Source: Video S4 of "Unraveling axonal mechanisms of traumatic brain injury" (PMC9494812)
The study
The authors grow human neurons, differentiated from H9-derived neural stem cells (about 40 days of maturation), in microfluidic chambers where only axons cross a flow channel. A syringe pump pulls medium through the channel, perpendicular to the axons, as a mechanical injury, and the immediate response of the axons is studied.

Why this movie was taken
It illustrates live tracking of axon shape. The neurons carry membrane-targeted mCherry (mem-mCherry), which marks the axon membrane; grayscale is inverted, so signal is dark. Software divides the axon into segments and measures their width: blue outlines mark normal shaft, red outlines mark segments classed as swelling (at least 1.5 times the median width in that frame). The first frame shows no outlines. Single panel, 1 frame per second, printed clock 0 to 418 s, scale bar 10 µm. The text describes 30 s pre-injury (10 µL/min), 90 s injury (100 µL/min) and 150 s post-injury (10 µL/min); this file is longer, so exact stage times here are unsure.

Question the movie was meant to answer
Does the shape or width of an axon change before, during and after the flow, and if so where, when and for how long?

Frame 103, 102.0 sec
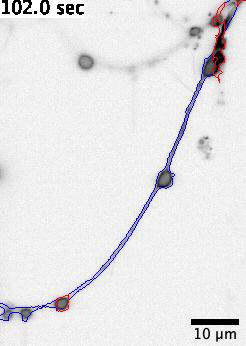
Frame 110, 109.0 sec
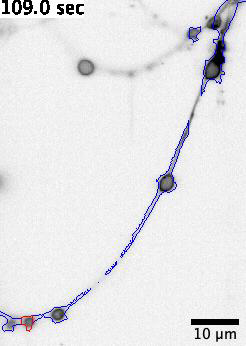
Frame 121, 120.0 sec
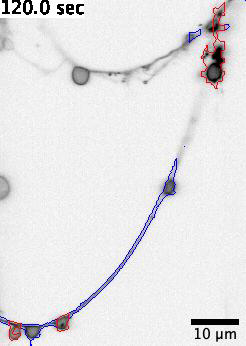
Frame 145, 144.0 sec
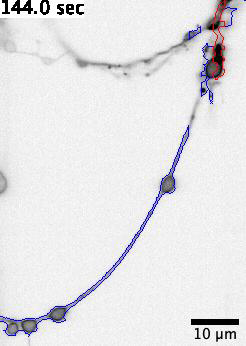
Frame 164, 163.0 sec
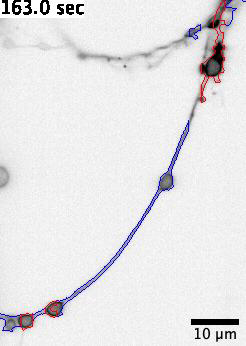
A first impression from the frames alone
A second varicosity stretches to a pear on a narrow neck and its body disappears in one second, leaving a shrinking tether. Frames: a teardrop forms by 128 s and a full pear on a narrow neck at 130 s. At 131 s only a tether of about 9 µm remains; it shortens and is gone by 140 s. The body was still full when the neck was thin, so fission is likelier than draining (inference). This independently repeats the first loss, but about 60 s later and when the main axon is already near force balance. That raises the possibility of delayed failure under sustained load, such as slow neck thinning or loss of cortical support, instead of failure at peak load.

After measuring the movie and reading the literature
Flow tears a bulge off a living axon
Near the end of the fluid-flow injury, a rounded bulge on a second human axon is pulled into a pear and is gone within one second, while the visible axon stays in one piece, leaving a thin membrane thread that disappears over about ten seconds.

What could not be tested comes first. Flow was not measured in this movie, the lost body was not seen downstream, and nothing marks the cytoskeleton or tells a sealed body from a burst one. The same loss from an identified axon was not found in any of the 5 other movies opened, though 3 of those cannot show membrane.

What is seen is clear. A swelling on a second axon is nearly round until about 121 s, hanging on the downstream side. It lengthens, slowly and then quickly, to 3.4 by 7.7 µm at 130 s, and its fitted volume does not fall. A waist of 1.2-1.5 µm appears only in the last frame. One second later the body is gone. Signal below the axon drops from 37.6k to 7.0k. Focus is not the reason: at 125 s the shaft is just as blurred and the body is fully visible. Between those matched frames the neighbouring shafts change by about 0.2k. A thread remains, re-extends at 138 s and collapses by 140 s. The visible axon stays whole.

The main axon lost most of a bulge likewise at 70-71 s. That makes 2 of about 6 swellings in this movie; the rest stay attached, as do about 8 on the tracked axon of Video S5. Looser parallels are a GFP-filled lobe of unknown origin in S5, lost within half a second, and a small bead in S6.

The best explanation is drag tearing off an off-axis bulge. Fig. 6I fits, with tubulin along one edge of a swelling, but does not test it. One measurement complicates the picture: bulge signal rises 17% in the last five seconds, so membrane may be drawn from the axon as it stretches.

The first reader's delayed failure under sustained load is not shown. The paper places injury at 30-120 s in this movie, and flow takes most of that time to build. The first loss falls on the rising ramp. The second comes about ten seconds after the nominal step-down, with main-axon deflection still near its maximum. Unequal bulges would suffice. Slow creep is still possible, because the second axon barely moved while its bulge lengthened.

The passages, Figs 1, 2, 3 and 6, and supplementary Figs S1, S2 and S4 do not report shedding. Flow-driven rupture of beaded threads is known in megakaryocytes. What is left as new is the axon setting: here, a swelling that vanished had not recovered.

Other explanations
1) Slow creep of the neck as a contributing process: about 35%, not exclusive. For: second-axon ridge steady at 70-72 px from 112 to 130 s while the bulge lengthens from about 123 s. Against: load unmeasured, one event. 2) Bursting, with contents and membrane swept away: about 15%. For: 1 s sampling cannot see it, and Fig. S2B notes parts of injured axons filling with dextran, although the marked significance is for detergent against control. Against: an intact-looking stump and continuous shaft, and no large collapsed remnant. 3) Draining into the axon: under 3%; volume does not fall and focus-matched shafts gain about 0.2k against over 30k lost. 4) Leaving focus: under 2%; body visible at equal blur at 125 s and never returns. 5) Stuck fragment or vesicle rather than the axon's own swelling: about 10%; it travels with the axon from about 80 s and leaves a thread joined to it, but continuity of the interior was not tested. 6) Outline, repeated-frame or display artefact: excluded at this site.

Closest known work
Nearest opened: PMC4761988 (keyword passages). Anchored megakaryocytes under flow form beads on a thread, break between beads, the free end is carried off, and ruptures are usually preceded by brief acceleration. Same: anchored process, flow, bead loss, acceleration first. Differs: platelet precursors over minutes. What is left as new: the same kind of event on a human axon whose visible shaft stays whole. PMC8785443 (keyword passages): fluid puffing induces axonal varicosities within seconds and reversibly; same force and cell part, but no passage returned describes detachment. PMC11386954 (keyword passages): uterine mechanical force promotes exopher extrusion from C. elegans neurons; same force-promoted loss of a large vesicle, but in vivo and tied to proteostress. PMC11581001 (abstract opening only, a check, not opened): patterns of axonal spheroid disappearance after nerve injury in zebrafish; overlap untested.

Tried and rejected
Focus loss, repeated frames, outline artefact and draining were tested and rejected. 'The tether steadily shortens' rejected. 'Neck thin while the body is full' kept only in part: waist 1.2-1.5 µm. Growth of the bulge before 119 s not claimed, because fitted volume swings between 27 and 42 µm3 with focus from 94 to 118 s. Strictly closed-volume stretching not claimed, because signal rises 17% and volume is highest (46.7 µm3) in the last frame. Automatic tracking of the main-axon swelling was noisy, so ridge position at fixed columns was used. A dark speck low in the field at 71 s could be the first shed body; the link could not be shown.

